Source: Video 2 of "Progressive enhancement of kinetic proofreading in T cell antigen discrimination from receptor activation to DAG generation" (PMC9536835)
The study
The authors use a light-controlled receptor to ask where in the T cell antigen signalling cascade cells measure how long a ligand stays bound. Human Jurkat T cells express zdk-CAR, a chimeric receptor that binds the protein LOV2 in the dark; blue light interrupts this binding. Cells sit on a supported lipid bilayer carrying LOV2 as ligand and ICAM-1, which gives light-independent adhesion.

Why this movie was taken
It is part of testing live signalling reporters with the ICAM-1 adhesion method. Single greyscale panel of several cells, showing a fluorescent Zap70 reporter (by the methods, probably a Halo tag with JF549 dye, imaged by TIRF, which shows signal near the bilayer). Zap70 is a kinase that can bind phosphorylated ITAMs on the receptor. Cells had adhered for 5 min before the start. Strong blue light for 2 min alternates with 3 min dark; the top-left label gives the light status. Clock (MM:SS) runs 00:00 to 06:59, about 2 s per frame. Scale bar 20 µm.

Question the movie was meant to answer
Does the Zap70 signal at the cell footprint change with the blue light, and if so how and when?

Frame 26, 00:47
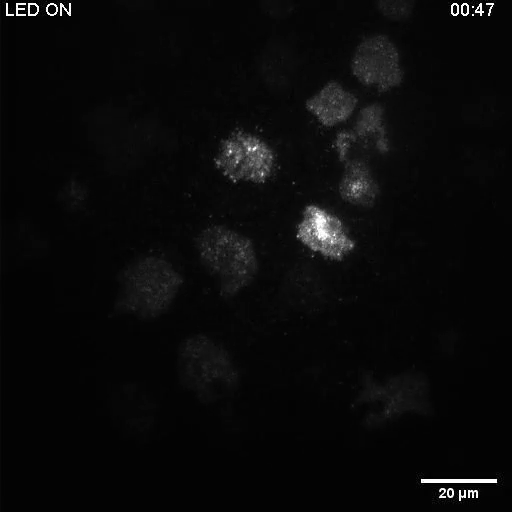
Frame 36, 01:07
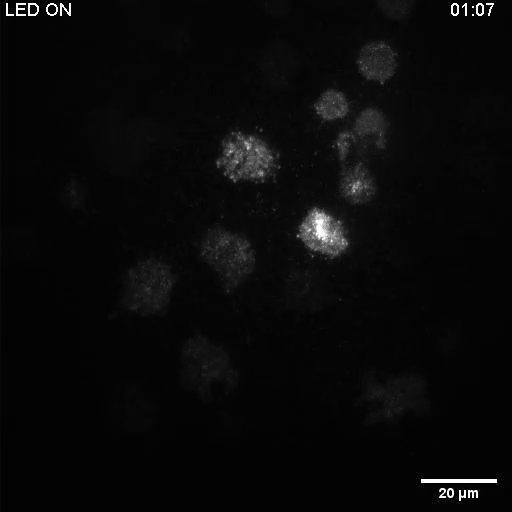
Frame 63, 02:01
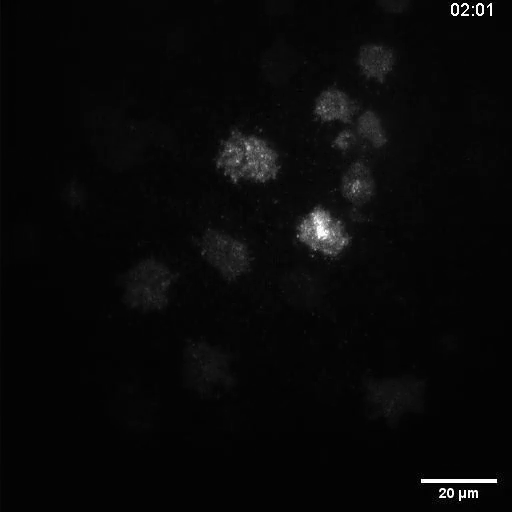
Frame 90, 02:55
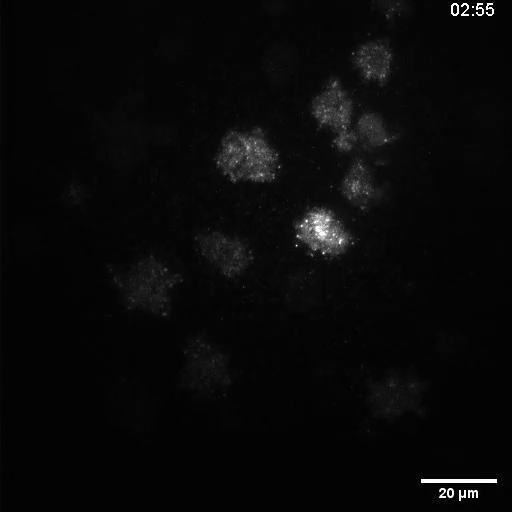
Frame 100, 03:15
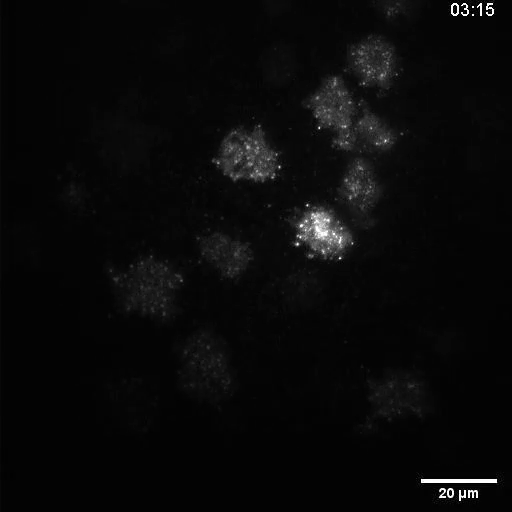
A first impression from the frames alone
Footprints collapse late and fairly abruptly, about a minute after light onset, with similar delays in the same cells in both pulses. Seen: Zap70 puncta fade within tens of seconds, but these footprints stay spread and then shrink over roughly 10-20 s. The angular cell does this at about 00:47-01:07 and the top-right cell at about 00:50-01:07. In pulse two the top-right cell shrinks mainly between 05:45 and 06:09, and the angular cell rounds by about 06:09. Established: T cell spreading depends on actin driven by receptor signalling. Inference: spread area does not follow docked Zap70 in proportion. A slower intermediate (LAT/SLP-76 complexes, diacylglycerol, Rac, active integrin) may decay until cortical tension wins at a threshold, giving a second, longer memory of ligand loss downstream of Zap70. Repetition within a cell hints at a cell-specific delay.

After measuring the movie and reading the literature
T cells let go late after ligand loss
When light cut T cells off from their ligand, the docked Zap70 signal half faded within about 16 seconds but the spread footprint reached half of its shrinkage only at about 45 seconds, later than Zap70 in all 9 measured cells of this movie in both light pulses.

T cells spread on a surface while their receptors signal. Here light stops ligand binding, and the Zap70 label also outlines the footprint, so letting go can be timed. What drives it cannot be tested here: no light-insensitive ligand, actin label or inhibitor is in the set.

The delayed shrinkage is real. The top-right cell falls from 198 to 74 µm2 in the first pulse and 184 to 67 in the second; the angular cell from 160 to 57 and 135 to 71. Area reached half-loss later than Zap70 in 9 of 9 cells in both pulses, at three thresholds, with medians near 45 s against 12-16 s. Drift is negligible and area and signal recover in the dark.

The first reader overstated how sudden it is: the fall was completed within 20 s in 0 of 18 cell-pulses. In the two named cells it takes about 28-48 s. The early plateau shortens with a fixed threshold; the midpoint lag stays.

The same-cell delay is suggestive. In this movie it is not significant with adaptive thresholds (rho 0.55 and 0.59) but is with the fixed one (0.86). The LAT movie supports it (19 cells, 0.52, p=0.02); the 8 DAG cells do not (-0.27). All 36 cells give r=0.35, p=0.02. The amount of loss repeats better than its timing.

The interpretation survives in part. Area does not follow Zap70 in proportion. But in sister movies LAT clusters and DAG are half lost by 16-20 s, while area reaches half-loss at 32-46 s; area was later in 17 and 18 of 19 LAT cells and 7 of 8 DAG cells. So those two proposed intermediates do not alone carry the delay. Actin, Rac or integrin may, or plain mechanics: the ligand bonds are adhesive and cells detach without ICAM-1. A threshold is not established. During respreading, Zap70 puncta lag area in this movie, which a simple slow filter of Zap70 would not give.

The source passages and Figures 2-5 that I read do not measure area. Figure 2D shows smaller inactive footprints, and a supplement legend mentions cytoskeletal rearrangement after inactivation. The same laboratory's 2019 paper plots light-gated area as a population mean. New is the order of timing against three reporters, and tentatively the per-cell timing. The decisive test is RICM area with F-actin while a kinase inhibitor stops signalling and ligand bonds are kept.

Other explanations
1. Mechanical release (about 30 %): zdk-CAR/LOV2 bonds are themselves adhesive; with them gone only ICAM-1 holds and the cell relaxes without signalling memory. For: the authors say cells detach without second adhesion. Against: LOV2 lifetime is 3.3 s but shrinkage peaks at about 35-70 s in A, B and H. Not decisive, because peeling can also lag; untested here.
2. Direct blue-light effect (about 5 %): against, area recovers and two pulses match; the 2019 paper saw no light-driven DAG change without LOV2, but I found no area data for that control. Untested in this set.
3. Segmentation or dimming artefact (under 5 %): 9/9 later at three thresholds and visible by eye.
4. For same-cell delay, uneven light (about 5-10 %): timing is unrelated to field position, partial 0.66.
5. Area in proportion to Zap70 (under 5 %): excluded by the lag.

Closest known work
NEAREST, opened by passages: PMC6488292 (Tischer and Weiner 2019), same receptor and light control. Fig 1 supplement 2 and its Video 5 plot RICM cell area (31 cells, mean): larger area with longer ligand half-life, and 'cells spread onto the SLBs in a blue-light-gated fashion'. It also says footprints are small when cells are not stimulated and no passive antibody is used. Same: area is light-gated. Different: antibody adhesion. Left as new: the timing of contraction relative to Zap70, LAT and DAG under ICAM-1, and the tentative per-cell timing; the passages I read do not give these, but I could not see that figure or video, so its traces might contain the lag.
Not opened, abstracts only: PMC9718779, LAT condensate onset delay and lifetime; PMC6426652, antigen unbinding and actin flow at steady state; PMC4657482, early spreading on pMHC.

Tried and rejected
One script returned no output and was rerun. Proportional, 1-3 stage lag and threshold models compared: proportional rejected, threshold not identifiable. '10-20 s collapse' rejected: 0 of 18. Against a cell-specific delay: Video 2 p=0.13 and 0.10 with adaptive thresholds, DAG cells rho -0.27. What repeats between pulses most strongly in Video 2 is the amount of loss (rho 0.83), not its timing. Against Zap70 setting the clock: a cell's area t50 is unrelated to its Zap70 t50 (rho -0.03), weakly to LAT (0.33, p=0.04). Two LAT cells in pulse 1 and one in pulse 2, and one DAG cell in each pulse, did not show later area. DAG cells are mostly too dim to segment (8 passed of 37). In the dark, area rises slightly before Zap70 puncta in Video 2 (t50 70 against 83 s) and after LAT and DAG in theirs, so area is not simply the slower variable in both directions.

